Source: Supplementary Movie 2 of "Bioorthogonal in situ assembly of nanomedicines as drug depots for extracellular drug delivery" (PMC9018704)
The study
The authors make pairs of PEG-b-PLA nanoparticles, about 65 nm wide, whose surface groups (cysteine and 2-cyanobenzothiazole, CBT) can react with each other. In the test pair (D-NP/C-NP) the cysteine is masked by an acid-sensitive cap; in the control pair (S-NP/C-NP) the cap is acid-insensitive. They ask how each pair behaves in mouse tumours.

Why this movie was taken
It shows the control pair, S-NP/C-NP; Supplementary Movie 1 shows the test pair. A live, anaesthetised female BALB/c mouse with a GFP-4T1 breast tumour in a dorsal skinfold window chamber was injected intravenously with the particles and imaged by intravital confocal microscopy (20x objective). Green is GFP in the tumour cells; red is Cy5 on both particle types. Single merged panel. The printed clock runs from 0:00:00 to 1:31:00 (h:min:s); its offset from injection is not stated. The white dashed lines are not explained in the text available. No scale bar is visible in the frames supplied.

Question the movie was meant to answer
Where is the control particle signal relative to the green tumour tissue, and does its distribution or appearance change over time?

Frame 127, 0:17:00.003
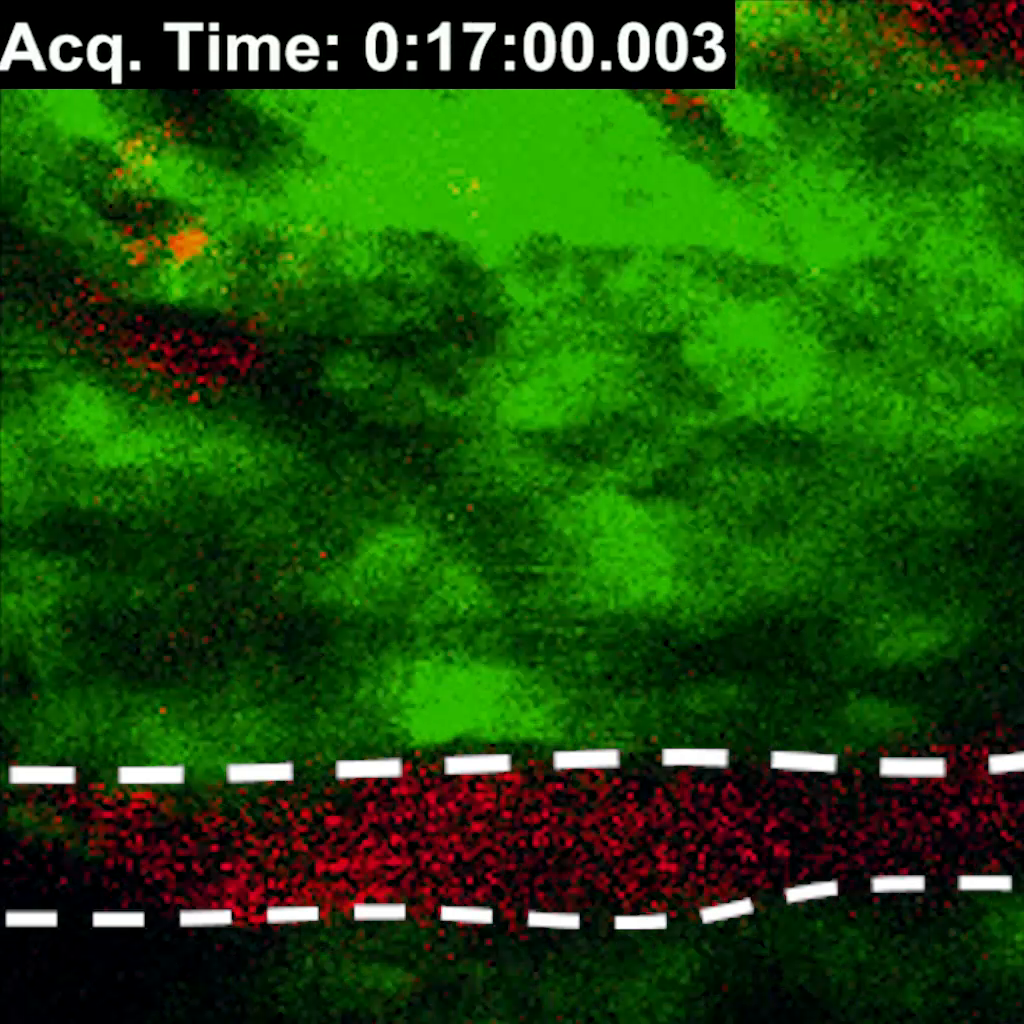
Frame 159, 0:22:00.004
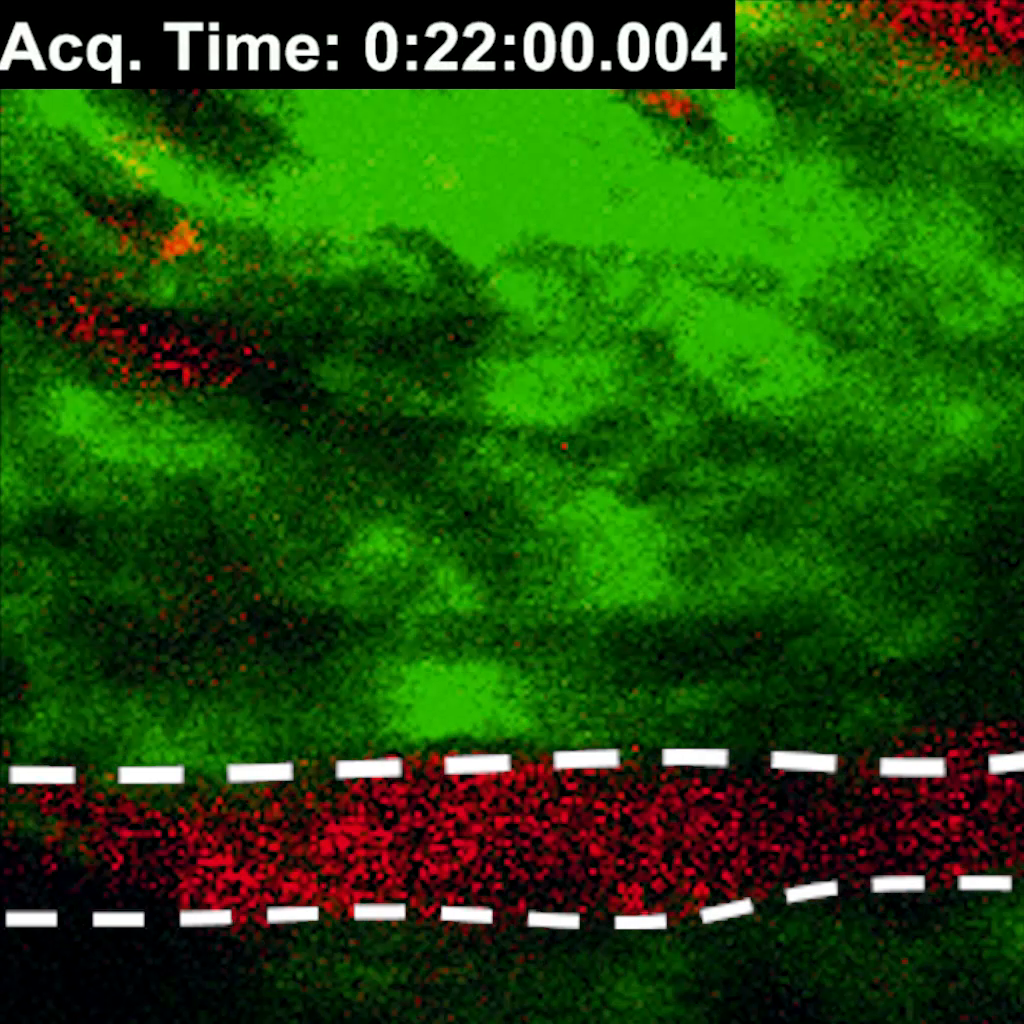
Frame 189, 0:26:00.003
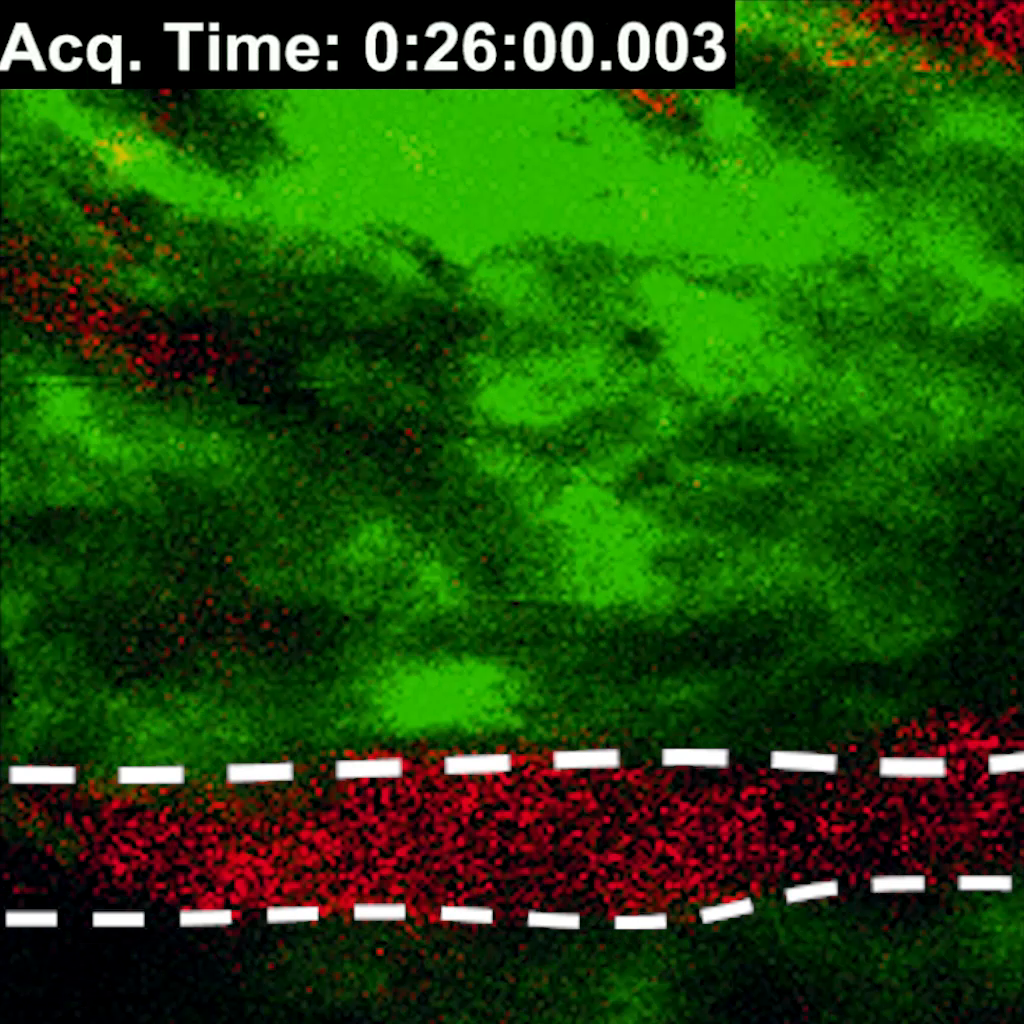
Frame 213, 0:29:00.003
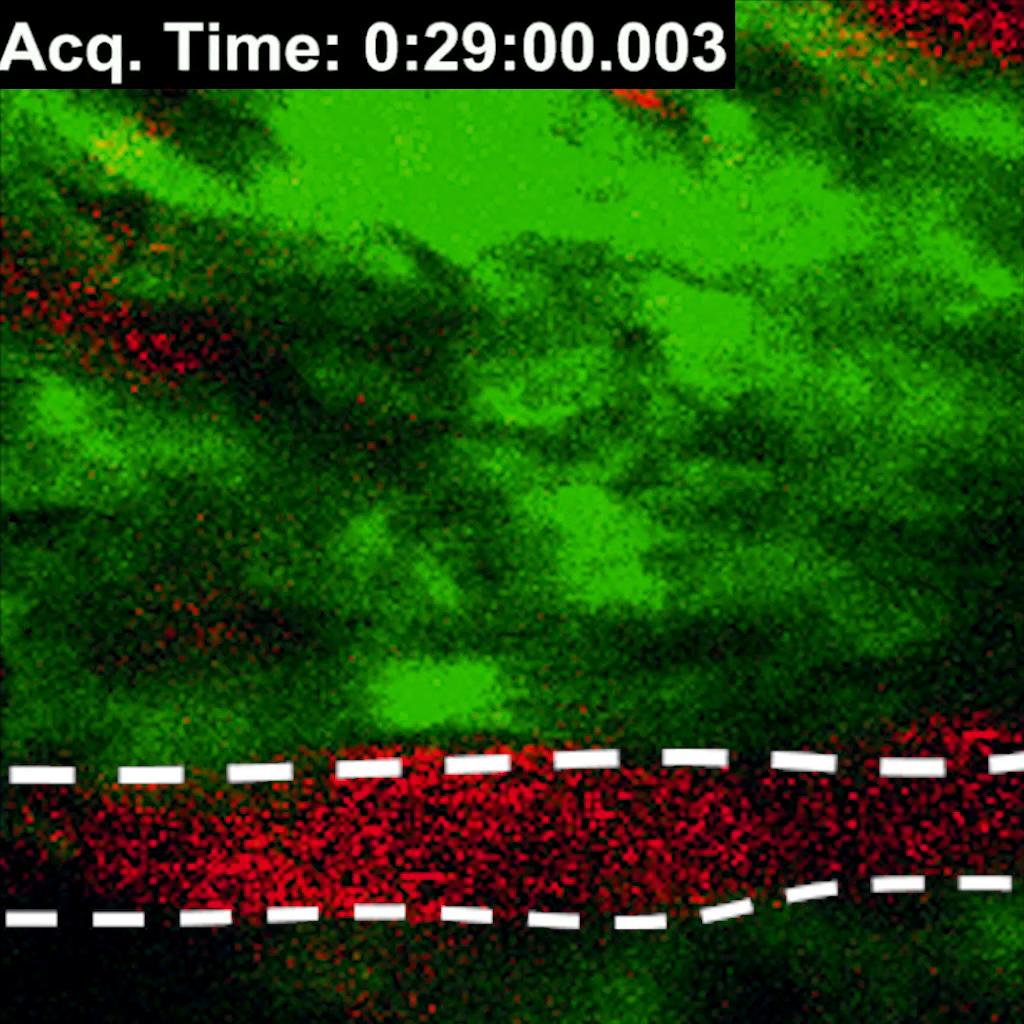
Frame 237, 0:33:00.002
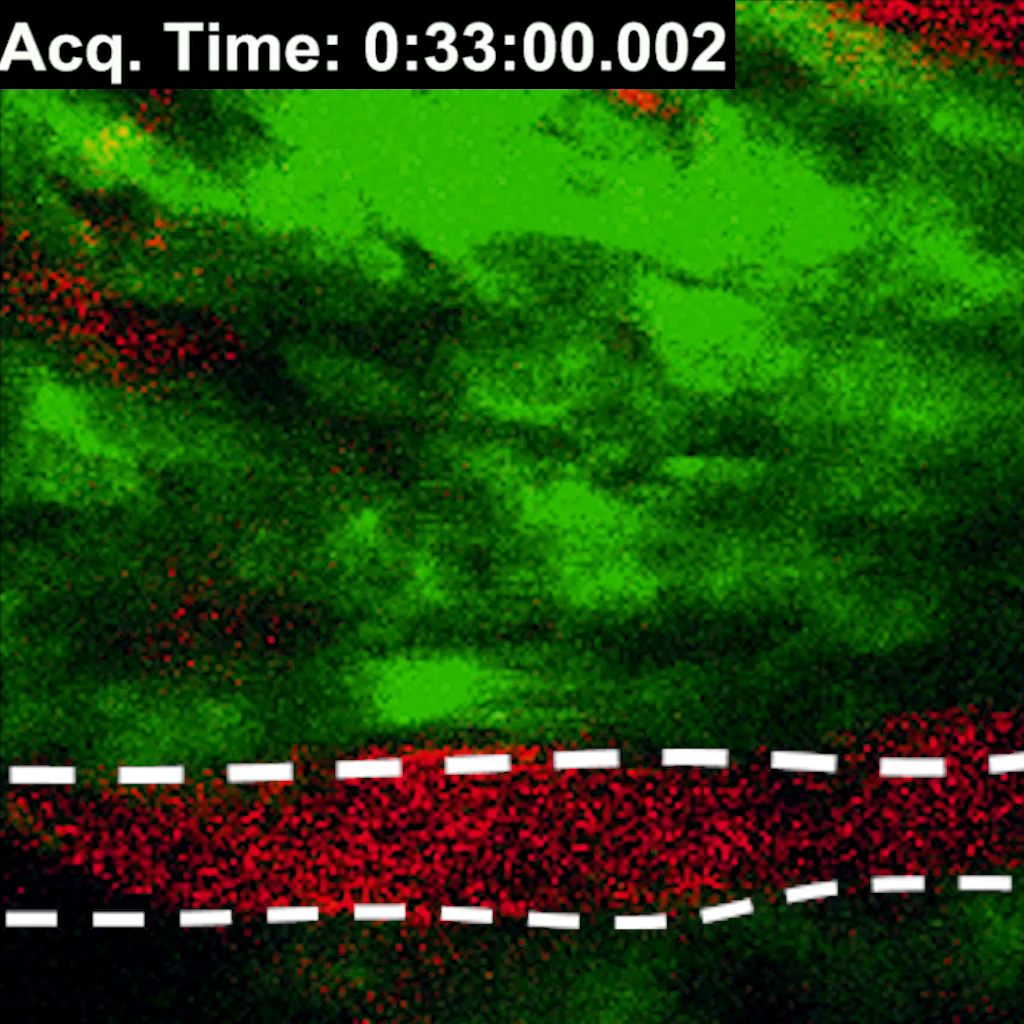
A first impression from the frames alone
Control particles build a stationary rounded Cy5 patch away from the main vessel while the tumour slides past it. Seen: the pocket is almost free of Cy5 at the start, shows sparse specks from about 17-20 minutes, forms a rounded patch by about 43 minutes and ends at its strongest, although channel Cy5 is not rising late on. The patch stays in place while GFP cells around it shift. Inference: a local leakage pool, a resident phagocyte collecting particles, or a small vessel running through depth that comes into focus. A phagocyte or pool embedded in the sliding tissue should move with it, so staying put mildly favours a structure anchored to the vessel bed or at another depth. That counts against the simplest matrix-trapping story. If it is real accumulation, the control pair also delivers particles to discrete sites outside the main vessel without acid-triggered linking.

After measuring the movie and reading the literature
Fixed red patch: vessel or leak, cannot tell
In one mouse tumour given control nanoparticles, one red patch about 30–45 µm wide brightens at a fixed spot while the green tissue beside it shifts, but this single-plane movie cannot tell a blood vessel drifting into focus from particles slowly leaking out.

A mouse tumour seen through a skin window carries one large blood channel. Above it to the left, one rounded Cy5 patch builds up while the green tumour beside it shifts. That description holds for 1 patch in 1 movie. Patch Cy5 rises from 3 to 65 display units over 91 minutes and keeps rising while the channel declines. Between 25 and 87 minutes it moves about 14 px, while 4 of 4 green templates move 74 to 125 px. One method, phase correlation, said otherwise; kymographs and three trackers oppose it.

What the patch is cannot be settled. The tests that would decide, a z-stack, a non-leaking vessel dye, or bleaching, are not available here. I lean to a blood-filled structure running through depth that drifts into the plane (about 45%). The scenery does change: a Cy5 structure at upper left slides and fades, bright cells vanish, and green tissue just above the channel is replaced by Cy5. The patch ends with less green relative to its ring than any of 100 sites without Cy5, as expected if something without tumour cells fills the slice.

Several measurements go against that reading. The green loss by fold is matched at 5 of those 100 sites. The detrended link between green loss and Cy5 gain, which I first counted as support, is ordinary at sites with no Cy5, so I withdraw it. Patch Cy5 exceeds mid-channel Cy5 in 7 of the last 10 images, more like accumulation, although it stays at about half the channel's brightest spot. The patch lacks persistent fine texture, like blood, but thinning showed that this test has little power. A slow leak anchored to a hidden vessel therefore stays close behind (about 38%). A phagocyte is less likely (10%): the patch is 30–45 µm wide, diffuse and fixed. Its onset also coincides with a jump in Cy5 elsewhere between 16 and 22 minutes, perhaps focus or gain.

Movie 1, the test pair, shows compact bodies and not this pattern; 0 of 1 movies repeats it, and no second control movie exists.

The paper shows the patch, unlabelled, in Fig. 3e at 1 h, and says both pairs gradually penetrate tissue. The nearest work, PMC9820361, already describes growing local leaks of ordinary polymer particles in 4T1 tumours, with a vessel label. What remains is one more possible example, not proof of delivery outside vessels.

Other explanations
SLOW LOCAL LEAK or perivascular deposit anchored to a fixed vessel (about 38%). For: steady rise over 70 min while the channel declines, core above mid-channel Cy5 in 7 of the last 10 images, faint halo. Against: no parent vessel visible in the plane; low late GFP is not specifically predicted, though a pool filling an already GFP-poor pocket could show it; a pool embedded in the sliding tissue should move with it.
PHAGOCYTE OR CLUSTER (about 10%). For: compact Cy5-bright cells exist at upper left early. Against: 30-45 µm and diffuse, does not move with tissue. Persistence 0.026 versus 0.36 for those cells, and they still give 0.12 when half the signal is removed; not fully brightness-matched.
GAIN OR FOCUS STEP alone (about 5%). For: channel Cy5 33 to 60 and top-right 35 to 57 between 16 and 22 min, when the patch appears. Against: patch/channel ratio rises for another hour.
Excluded as sole cause: bleed-through, noise, saturation, rising blood level (control areas near zero; channel falls late).

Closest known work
PMC9820361 (passages opened), nearest: PLGA-Cy5 and magnetic particles in 4T1 tumours leak through local perivascular microleakages and wide, unstable macroleakages, seen from 10-15 min and growing. Same: ordinary polymer particles, 4T1, discrete growing sites. Different: CD31 vessel label in that study, so the site is placed outside the vessel.
PMC10674452 (passages opened): PLGA-Cy5 clusters along vessel walls, some with pericytes; liposome leaks that brighten. Different: vessel wall seen.
PMC10887035 (passages opened): window-chamber dextran leakage under ultrasound; notes depth makes focusing hard.
PMC7318612 (abstract only): axial-motion artefacts in single-plane imaging, corrected with a vessel channel; brain.
PMC9018704 (source; passages and Fig. 3): shows the patch without comment.
Left as new: only the time course of 1 such patch in a control-pair movie, staying put beside shifting GFP.

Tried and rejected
Detrended GFP/Cy5 correlation: withdrawn after the 100-site null. Texture persistence: kept only as weak, after thinning; an early bump value of 0.25 fell to 0.137 away from the dashes. Flow streaks: patch 9 horizontal, 9 vertical, no different from the noise null; channel 681 versus 529, so uninformative. Phase correlation (a check failed in software) contradicted by kymographs and three trackers. Long-baseline matching gave inconsistent jumps, not used. First ROI set misplaced, replaced in a check.

